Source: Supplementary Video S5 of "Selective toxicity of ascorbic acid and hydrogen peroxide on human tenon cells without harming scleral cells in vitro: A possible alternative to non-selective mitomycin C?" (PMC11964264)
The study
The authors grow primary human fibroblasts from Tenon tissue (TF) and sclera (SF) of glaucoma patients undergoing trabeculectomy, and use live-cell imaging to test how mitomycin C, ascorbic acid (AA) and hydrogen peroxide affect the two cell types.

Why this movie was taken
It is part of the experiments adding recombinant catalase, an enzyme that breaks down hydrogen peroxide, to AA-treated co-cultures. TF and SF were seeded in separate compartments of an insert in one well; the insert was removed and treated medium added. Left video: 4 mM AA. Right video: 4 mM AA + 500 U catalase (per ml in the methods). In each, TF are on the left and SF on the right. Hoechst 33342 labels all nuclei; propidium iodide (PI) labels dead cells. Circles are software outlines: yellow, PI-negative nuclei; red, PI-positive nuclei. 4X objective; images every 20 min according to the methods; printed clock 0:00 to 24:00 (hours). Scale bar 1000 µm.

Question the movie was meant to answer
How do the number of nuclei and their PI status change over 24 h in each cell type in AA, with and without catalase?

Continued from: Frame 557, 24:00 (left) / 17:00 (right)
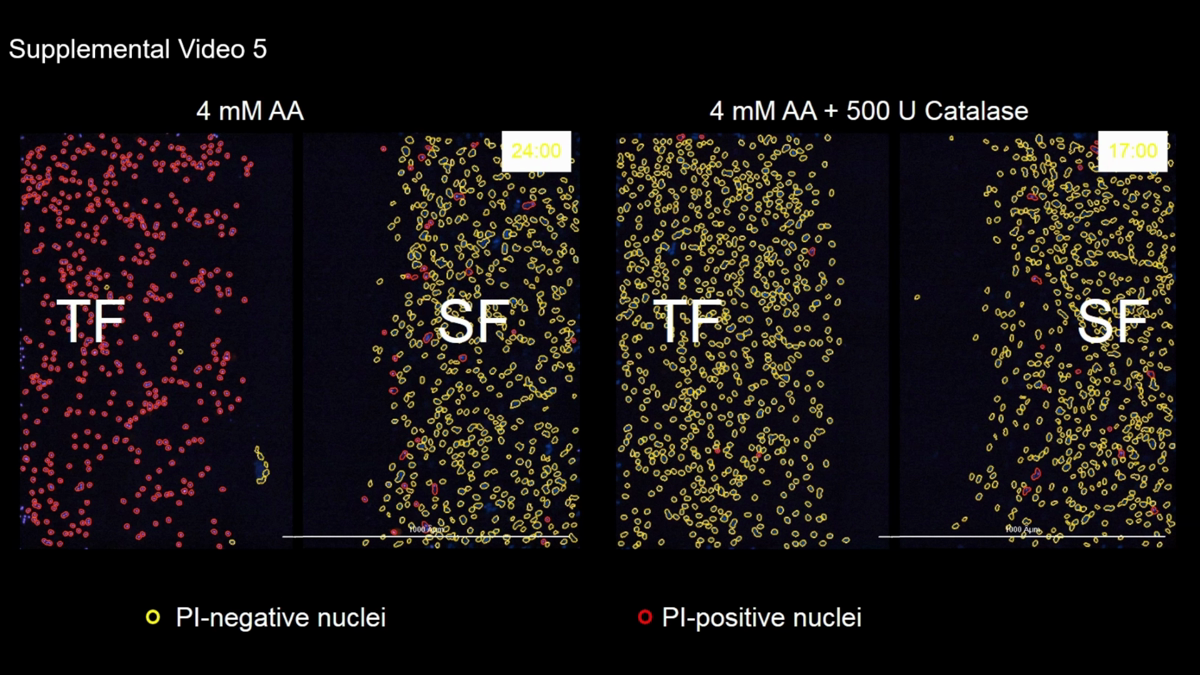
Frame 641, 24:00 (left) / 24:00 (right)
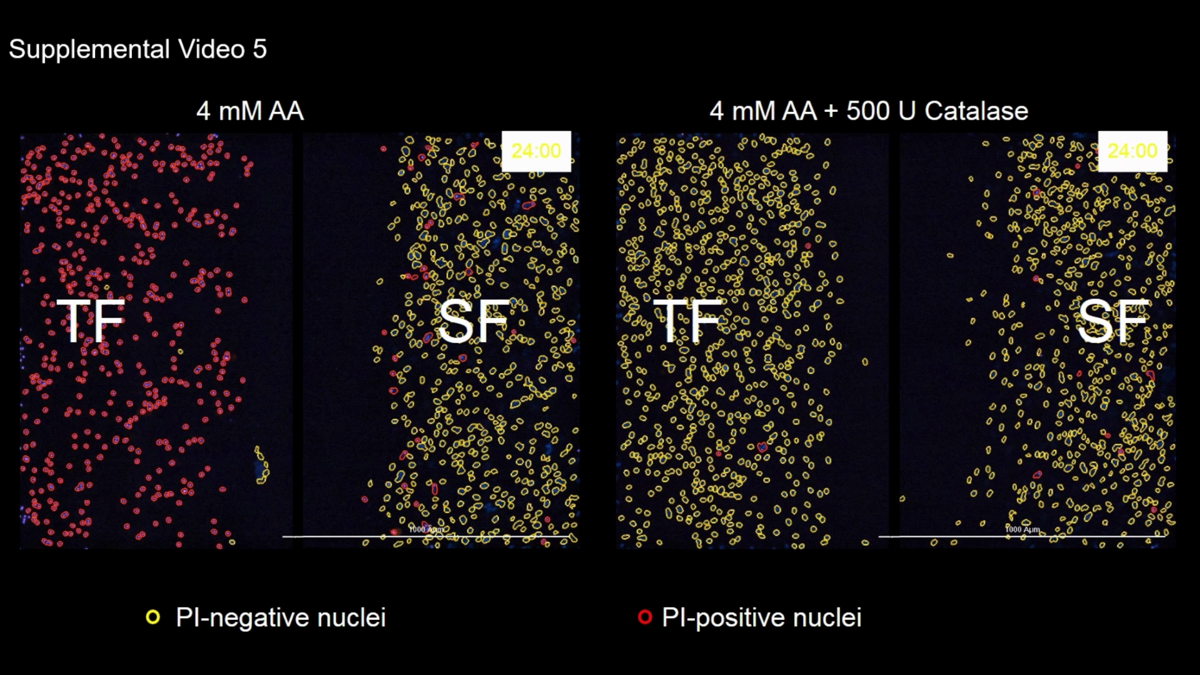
Tenon fibroblasts (TF) given catalase reach 24:00 with almost every nucleus excluding PI, whereas the AA-only TF are essentially all dead at the same time point. No late wave begins, so the enzyme prevents the killing within this 24 h window, which strongly supports extracellular peroxide as its driver. Inactive catalase would be the control for other protein effects.

Scleral fibroblasts (SF) gain no clear excess of PI-positive nuclei, and the broken row of dead edge cells seen in AA alone never forms. A few PI-positive outlines vanish, so some dead cells may have detached or lost detectable dye.

The leading SF resumes crawling, passes out of sight at the masked strip between the two halves at about 19:00, emerges on the same course by 20:00 and approaches the TF front, travelling roughly 300 µm in 7 h; a second advances steadily by about 190 µm. In AA alone the foremost living SF gained only about 50 µm over the whole day, so removing peroxide may also free SF to migrate, although one well each cannot settle this. A single TF also edges about 65 µm out of its front. Most cells in both fronts still hold, without clear net growth.

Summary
Tenon fibroblasts (TF) and scleral fibroblasts (SF) share one medium, in which millimolar ascorbate is known from other work to generate hydrogen peroxide. With AA alone, TF keep their membranes intact at first; PI then enters a handful by 2:30 and about three quarters by 5:00. A crowded far corner still holds survivors at 8:30, but essentially none remain by 12:00. Part of the delay is probably the time from injury to membrane failure, since TF given peroxide directly in this study's peroxide movie die with a similar lag. Dead nuclei stay in place. SF remain mostly PI-negative to 24:00, with scattered deaths along the gap from about 12:00.

With catalase, TF exclude PI almost throughout 24 h, and SF form no row of dead edge cells. Catalase probably destroys peroxide in the medium before it overwhelms the cells. A few SF crawl far into the gap, but both fronts largely hold. The early rise in outlined nuclei is probably Hoechst uptake, so neither population shows clear growth.

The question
The movie answers the PI part clearly. In AA alone, TF go from almost all PI-negative at 0:00 to mostly PI-positive by 5:00 and essentially all (about 350) by 12:00, while PI-positive SF rise only from about 10 to 30, beside about 450 PI-negative ones. With catalase, about 3 TF of 570 and 10 SF of 450 are PI-positive at 24:00. The contrast strongly supports extracellular peroxide as the cause of TF death. Any benefit to SF is small and less certain.

It answers the number part only partly. Outlines rise steeply early, mainly through staining, until about 2:00 to 5:00, then show no clear growth. The TF sheet with catalase is about 1.5 times denser than the one without, but similarly crowded TF die under added peroxide in the same study's peroxide movie and none die there with catalase, so density is an unlikely explanation. There is one well per condition here, and neither an untreated nor an inactive-catalase control.

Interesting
1. TF death starts near the gap and in the lower sheet, and reaches the crowded far corner last. Position predicts death time better than local crowding, and under directly added peroxide TF die without this order. A gradient in the well, shared peroxide removal or spreading death could explain it; ferroptosis can cross human cell sheets as a wave (PMC11639682). The pattern is clear; the cause is not. Seed TF at graded densities with a peroxide sensor, and add a ferroptosis inhibitor such as ferrostatin-1.

2. SF survive in medium shared with dying TF, yet do not rescue them. In this study's monoculture movie, SF without TF also keep their shape in 6 mM AA for 36 h while TF round up, so the protection is probably SF's own. It has limits: about a quarter die by 24 h under added peroxide. I am fairly confident. Measure or knock down catalase and glutathione peroxidases, and compare labile iron.

3. A few SF move far into the gap with catalase, one reaching the TF side, while in AA alone the foremost living SF gains only about 50 µm. Peroxide may restrain migration at doses SF survive, or the cultures may simply vary. Confidence is low, with one well each. Track labelled SF with and without AA and catalase.

